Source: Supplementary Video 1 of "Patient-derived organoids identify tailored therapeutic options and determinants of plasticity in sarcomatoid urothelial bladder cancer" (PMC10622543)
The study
The authors establish a long-term organoid line, SarBC-01, from a patient with sarcomatoid urothelial bladder cancer, a rare subtype, and compare it with organoid lines from conventional urothelial carcinomas in molecular, drug and functional tests.

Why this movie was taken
It is the SarBC-01 recording in an in vitro invasion assay; companion movies show three conventional urothelial lines. Single cells from organoids were plated in low-adherence U-shaped 96-well plates (125 to 1000 cells per well; the number used here is not stated). After 5–8 days spheroids had formed at the bottom of the wells, about 70% of the medium was replaced with Matrigel, and the plate was spun and imaged in an Incucyte live-cell system. No drug treatment is described for this movie. Single panel, bright field, no fluorescent marker. Monitoring in the assay lasted 7 days; the frame interval and exact span of this file are not stated, and no clock or scale bar is visible in the frames supplied. Black margins in the last frame are outside the image.

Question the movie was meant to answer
Do the spheroid's area and outline change over time in Matrigel, and do cells move into the surrounding gel?

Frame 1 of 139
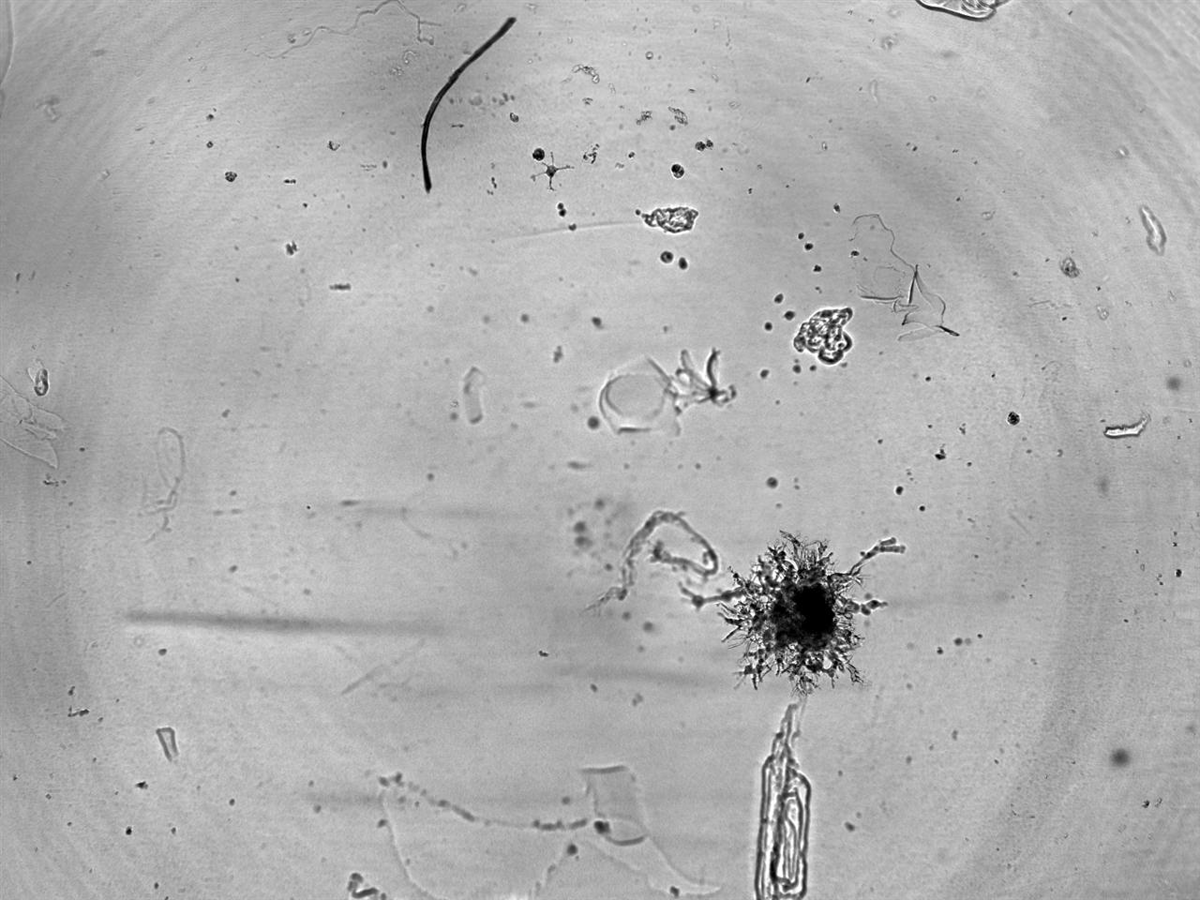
The system is a single spheroid of SarBC-01 cells, a sarcomatoid urothelial carcinoma line, embedded in Matrigel, a gel rich in laminin and collagen IV that resembles basement membrane. In low-adherence wells the cells can only hold on to one another, so they pack into a ball; adding Matrigel gives their integrins a matrix to grip, pull on and degrade. Sarcomatoid tumours are generally thought to have undergone epithelial–mesenchymal transition, with weakened cell–cell junctions and greater motility, so the assay asks whether these cells leave the ball and how far they travel.

The spheroid is already not a smooth ball. Its core is compact and thick enough to block most transmitted light, and a looser fringe of branched, spiky projections surrounds it, with a few longer strands reaching further out. This suggests that outer cells have begun entering the gel as connected chains or elongated cells, although one frame cannot separate that from an irregular starting shape or material stuck to the rim. Most of the well, including the enlarged area, holds no obvious cell outgrowth; its scattered specks, fibres and sheets are probably debris, with perhaps a few single cells or small clumps that never joined the spheroid.

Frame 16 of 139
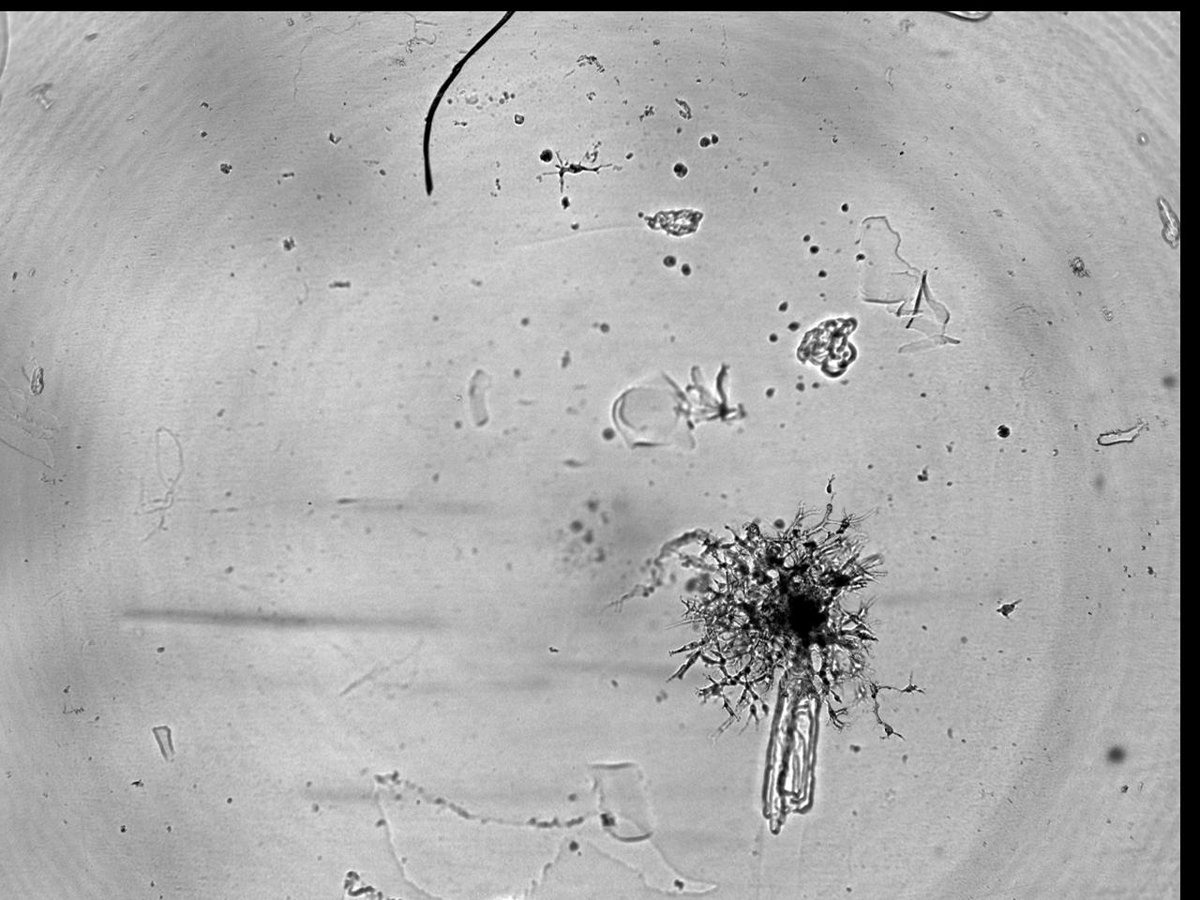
The SarBC-01 cells are invading the gel and have already begun to leave the spheroid. The branched fringe widens into a loose network that covers nearly twice the starting area, while the dense core looks slightly smaller, as expected if cells are moving outward rather than only dividing in place. This settles the doubt in the first note, since an irregular starting shape or stuck debris would not grow this way. Beside the core, a strand shoots out, pulls back and shoots out again; its tip then breaks away at frames 7–8, moves outward as a short rod and becomes a small branched cell well clear of the rim. Weak junctions probably gave way under its pull. Another early strand simply shortens back into the fringe, and a small cell at the end of a branching chain on a third side parts from it and soon links up again, so contacts are reversible.

The cells also pull on their surroundings. The sheet-like debris below and the fibre loop beside the spheroid are drawn inward, and nearby particles on several sides shift toward it, while distant ones barely move. Actomyosin force transmitted through integrins probably strains the gel; proteolysis may help open paths, but cannot be seen here. Far from the spheroid, a small star-shaped body rounds up, then spreads and rearranges its processes, so it is probably a living single cell rather than debris.

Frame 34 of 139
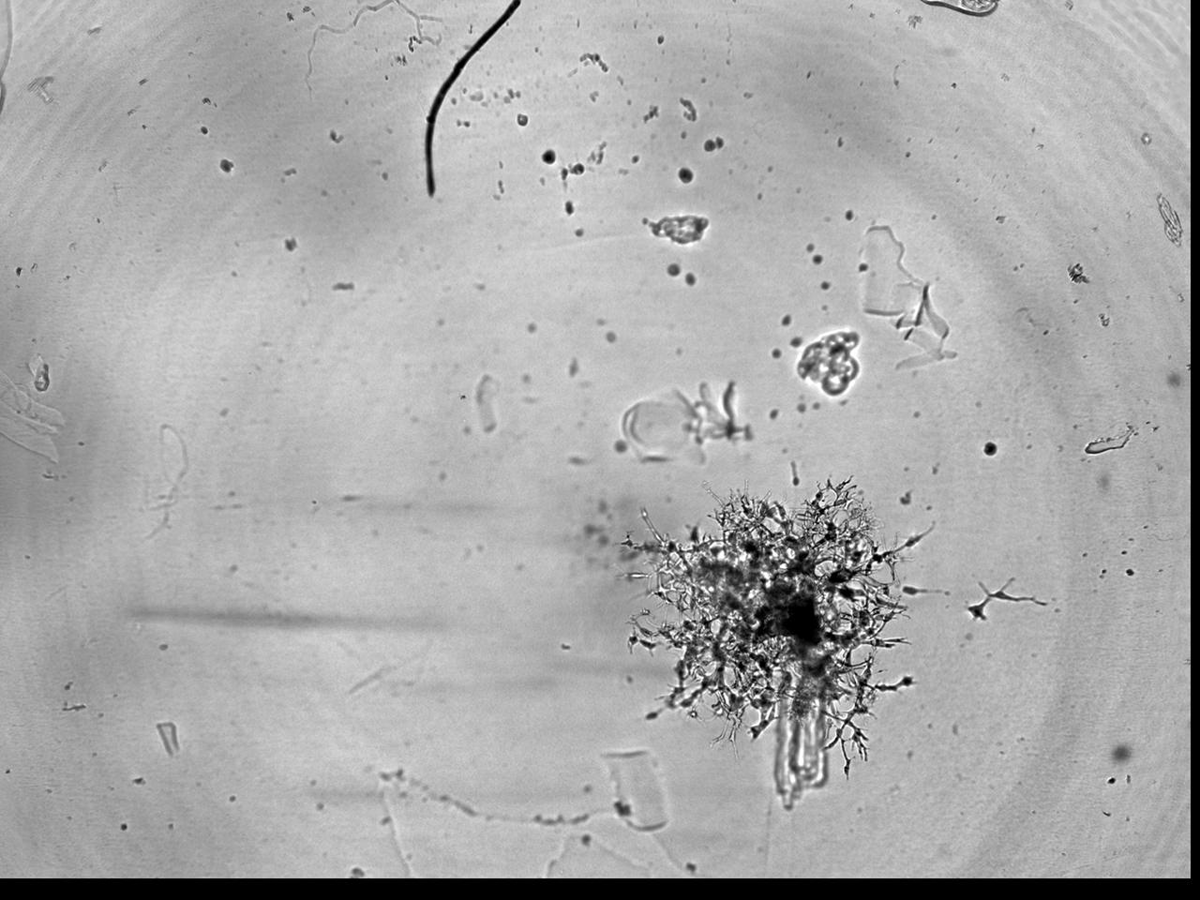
The SarBC-01 cells keep invading, and the fringe is maturing into a three-dimensional mesh of cell bodies linked by thin processes. It widens on most sides, to about 2.7 times the starting area, while the dense core stays about the same size, so migration probably drives much of the spread, with division possibly adding cells. Individual leaders remain unstable: the branching chain below and beside the core shortens back into the mesh as new spindle-tipped strands emerge elsewhere.

More cells now appear to separate from the edge as single spindles, including one above the fringe, consistent with weak cell–cell adhesion, though a thin out-of-focus link could persist. The cell that broke away earlier beside the spheroid has survived on its own: it elongates, contracts, then sends out long branched processes, a protrusion–retraction cycle typical of mesenchymal probing. The distant star-shaped cell instead loses its processes and becomes compact; stress, death or a pause could explain this.

Traction continues: the sheet and nearby particles creep inward, and the fibre loop disappears into the advancing mesh.

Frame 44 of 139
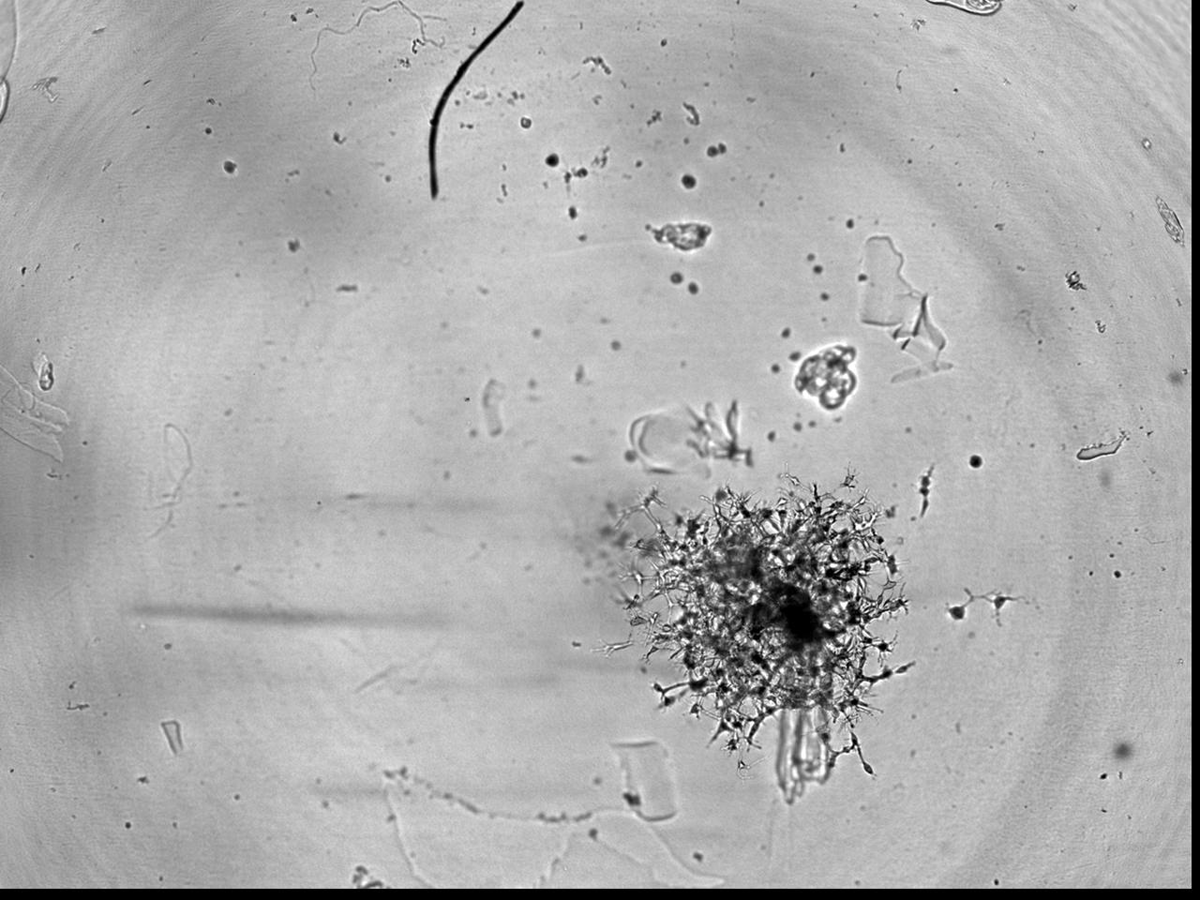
A SarBC-01 strand now breaks off from the spheroid as a separate unit. On the upper flank, a strand lengthens out of the mesh, its tip thickens into a branched cell body and its base thins. It then parts from the fringe and shortens into a short spindle with two swellings, perhaps two cells in file. Front adhesions probably held while actomyosin contraction pulled in the rear and weak junctions gave way.

Other excursions reverse. The side spindle is quickly lost, whereas the one above the fringe moves a little farther out, turns its process round and returns to the rim about four frames later, so a cell can leave and rejoin. The isolated cell beside the spheroid resolves into two bodies joined by a thin bridge. This could be division or two cells already in line; no rounding is seen, but that does not exclude division, since many mesenchymal cells in three-dimensional collagen divide while elongated (PMC4872764).

The mesh becomes more crowded without widening much, perhaps by infilling or division. Traction persists: the sheet, the rounded clump and nearby particles still creep inward.

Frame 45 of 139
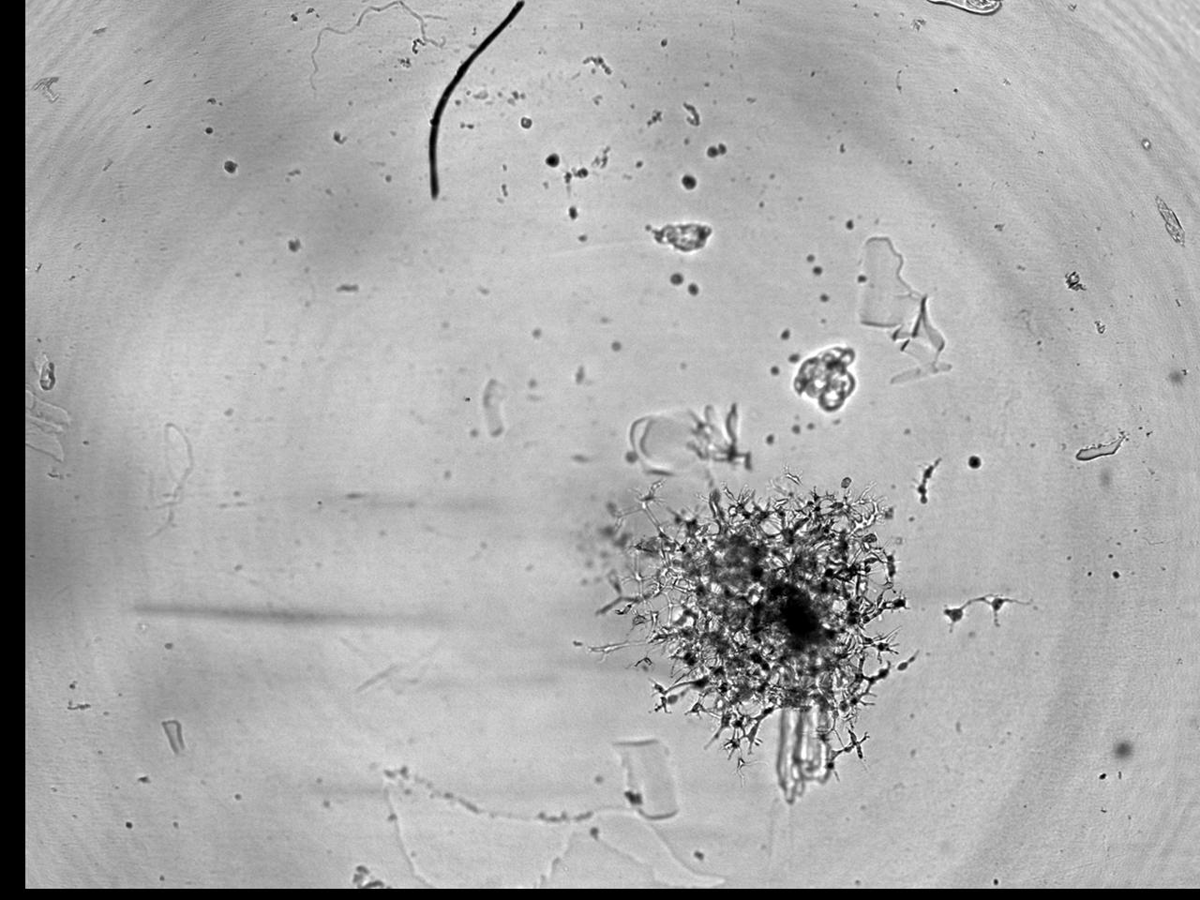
The spheroid keeps its overall extent over this single step, while its edge cells remodel quickly. Individual SarBC-01 cells are testing the gel rather than the whole front advancing. On the side opposite the isolated pair, a thin strand lengthens outward. Below the core, the long tip beside the rod-like debris pulls back into a compact, branched body. This turnover probably reflects actin-driven extension where adhesions hold and actomyosin retraction where they fail.

The spindle that broke away on the upper flank shortens its lower process and reaches outward at its upper end. It is therefore still alive and motile without contact with the mesh. The isolated pair beside the spheroid stays linked by a thin, now more arched bridge, and one cell keeps its long outer process; a completed division remains unproven.

Distant debris holds its place despite the wider margin, which is a reframing, so these shape changes belong to the cells.

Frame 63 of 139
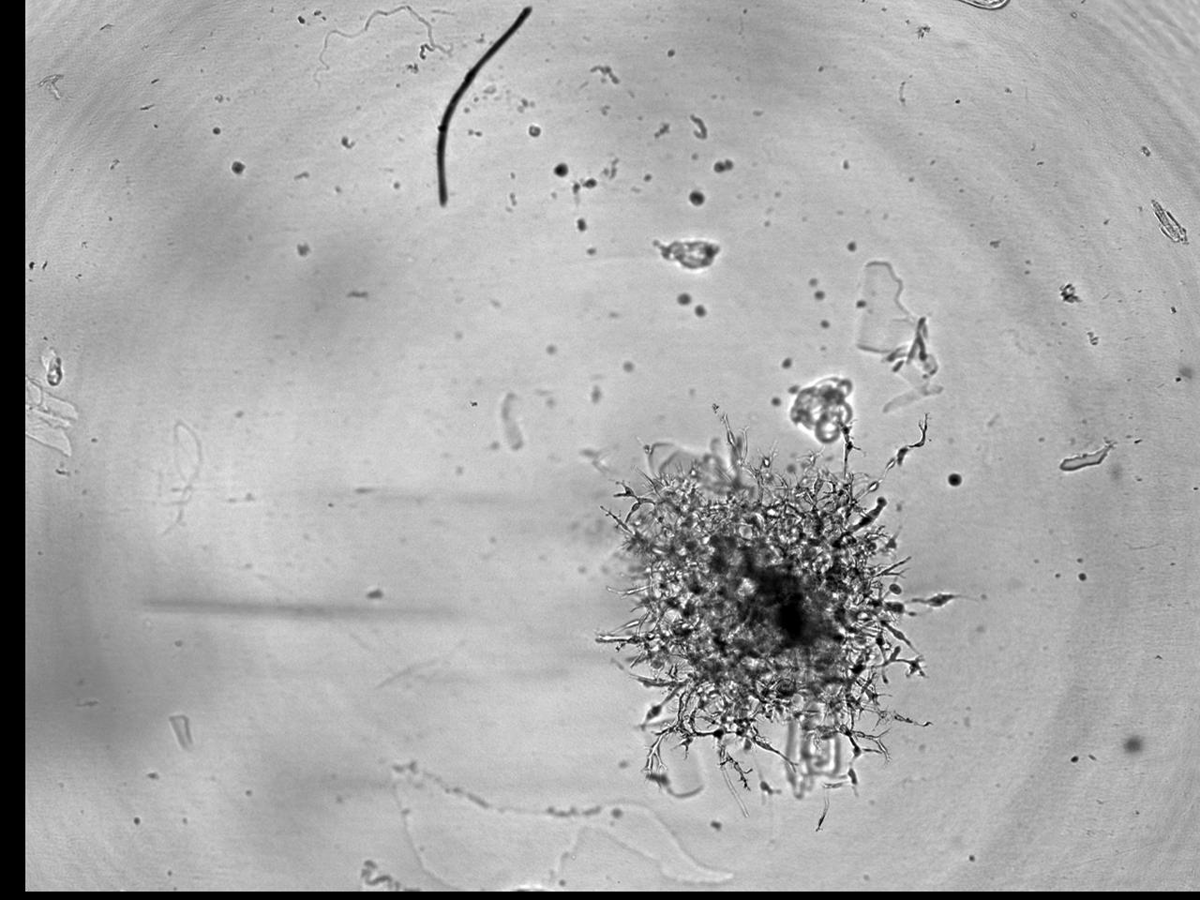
The SarBC-01 cells both leave and rejoin the spheroid, so detachment is reversible. Beside the core, the isolated pair becomes linked to the mesh early on; the chain then shortens, leaving one spindle close to the rim. Contact probably lets actomyosin tension draw the cells together, although mesh advance may contribute. Whether that pair arose by division remains unresolved.

The detached upper-flank unit stretches into a long, beaded chain and then breaks up. Its outermost body climbs onto the debris sheet above, its lowest pieces end near the rim, and the middle becomes a curved, branched spindle that by frame 63 seems tethered to a strand from the mesh. Nearby, a new strand reaches the rounded clump. On the opposite flank, a blurred body at the rim elongates and at frame 60 lies free; it then moves away quickly as a short, compact cell, probably a single-cell escape.

The front advances, mainly above and below the core, with many radial spindles, while the mesh becomes more crowded; division or inward recruitment could explain that. Matrix traction remains strong: the clump, nearby particles and sheets move toward the spheroid more than distant debris does. The folded sheet above and the sheet below now meet the fringe, brought there by inward pull as well as outgrowth.

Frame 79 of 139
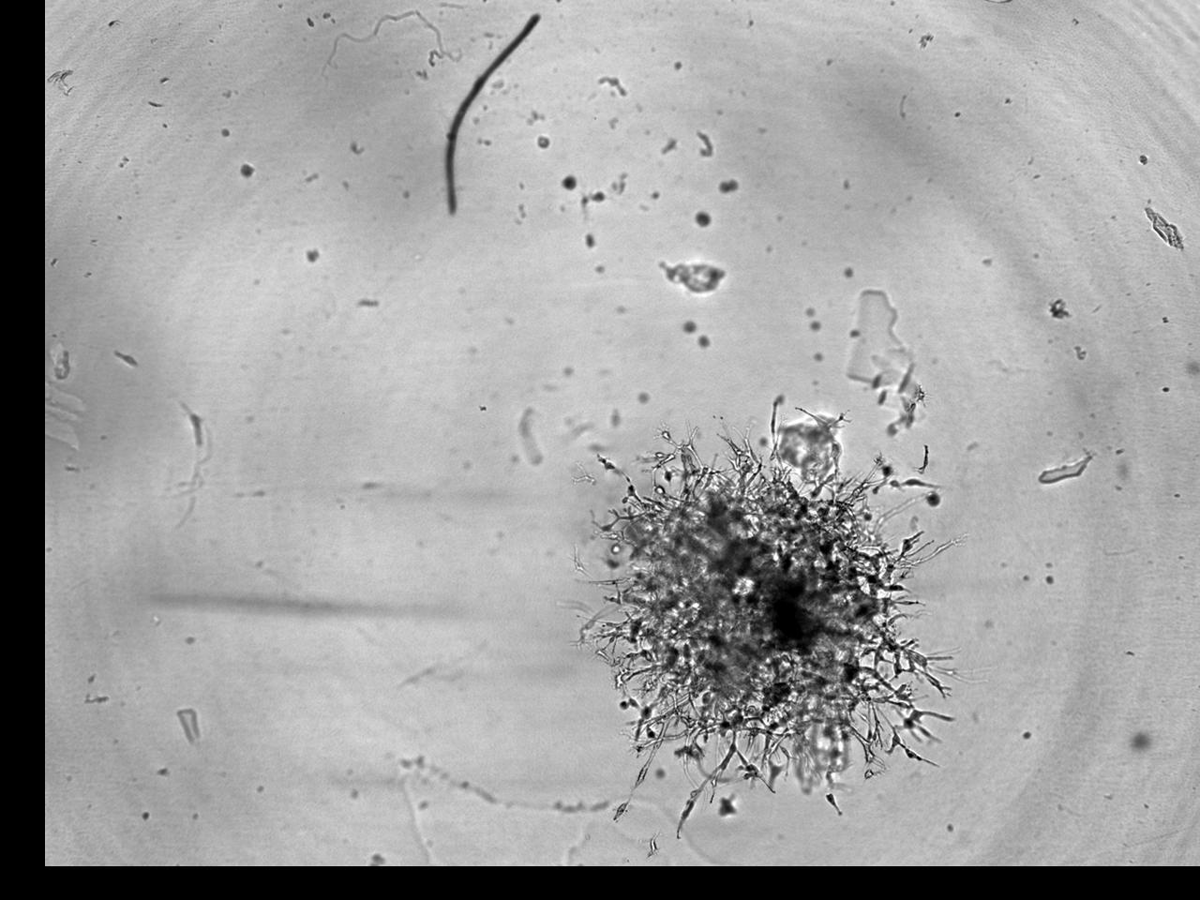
A lone SarBC-01 cell migrates far from the spheroid and divides there, so an escaped cell can still complete mitosis. It can be followed back to the body that left the rim shortly before frame 63. It travels quickly as a short, polarised body, crossing more than half a spheroid diameter in eight frames, and becomes star-shaped on reaching the faint distant fibre loop. At frame 75 it draws in every process and rounds into a smooth sphere; one frame later two elongated bodies lie end to end, and a thin thread still joins them at frame 78. This is the rounding, splitting and late bridge expected of mitosis and cytokinesis, although no chromosomes are labelled. One daughter then aligns along the fibre, perhaps by contact guidance, while the other moves farther out. The mother's speed suggests low resistance, perhaps along an interface rather than through dense gel.

The spheroid's front advances modestly. Long strands below it extend and partly retract, and a star-shaped cell persists beyond the rim, apparently detached. Traction continues: the rounded clump is drawn against the fringe and flanked by spindles, while the sheet and dark particle above also move inward more than distant debris.

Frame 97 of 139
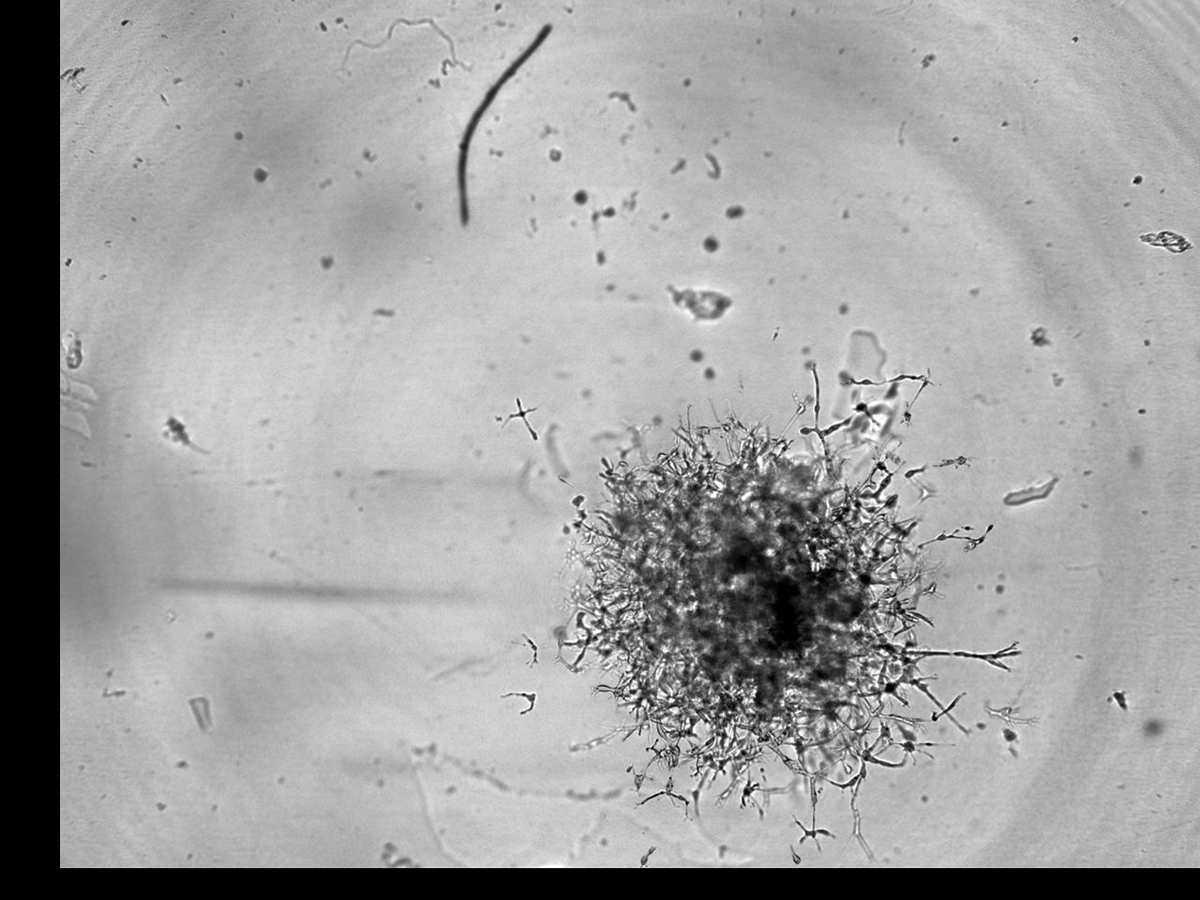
The two SarBC-01-like cells at the distant fibre loop act as a contractile unit, showing that matrix traction does not need the spheroid. They move outward in file, join into a chain and take up the end of the loop, then recoil into a branched cluster. As they do so, they reel in the fibre until only a short tail is left. Actomyosin pulling through adhesions probably explains this; the cells' final compact, granular form could mean strong contraction, a pause or injury.

Escape from the spheroid becomes more frequent. Small branched cells now lie clear of one flank, with a cross-shaped cell beyond them, while a body outside the opposite flank appears to move rapidly outward. A long strand there ends in a forked tip, so collective invasion continues alongside single-cell exit.

The front widens modestly and envelops the rounded clump. Spindles bridge to the sheet above and spread across it, while it and other flanking debris keep being pulled inward.

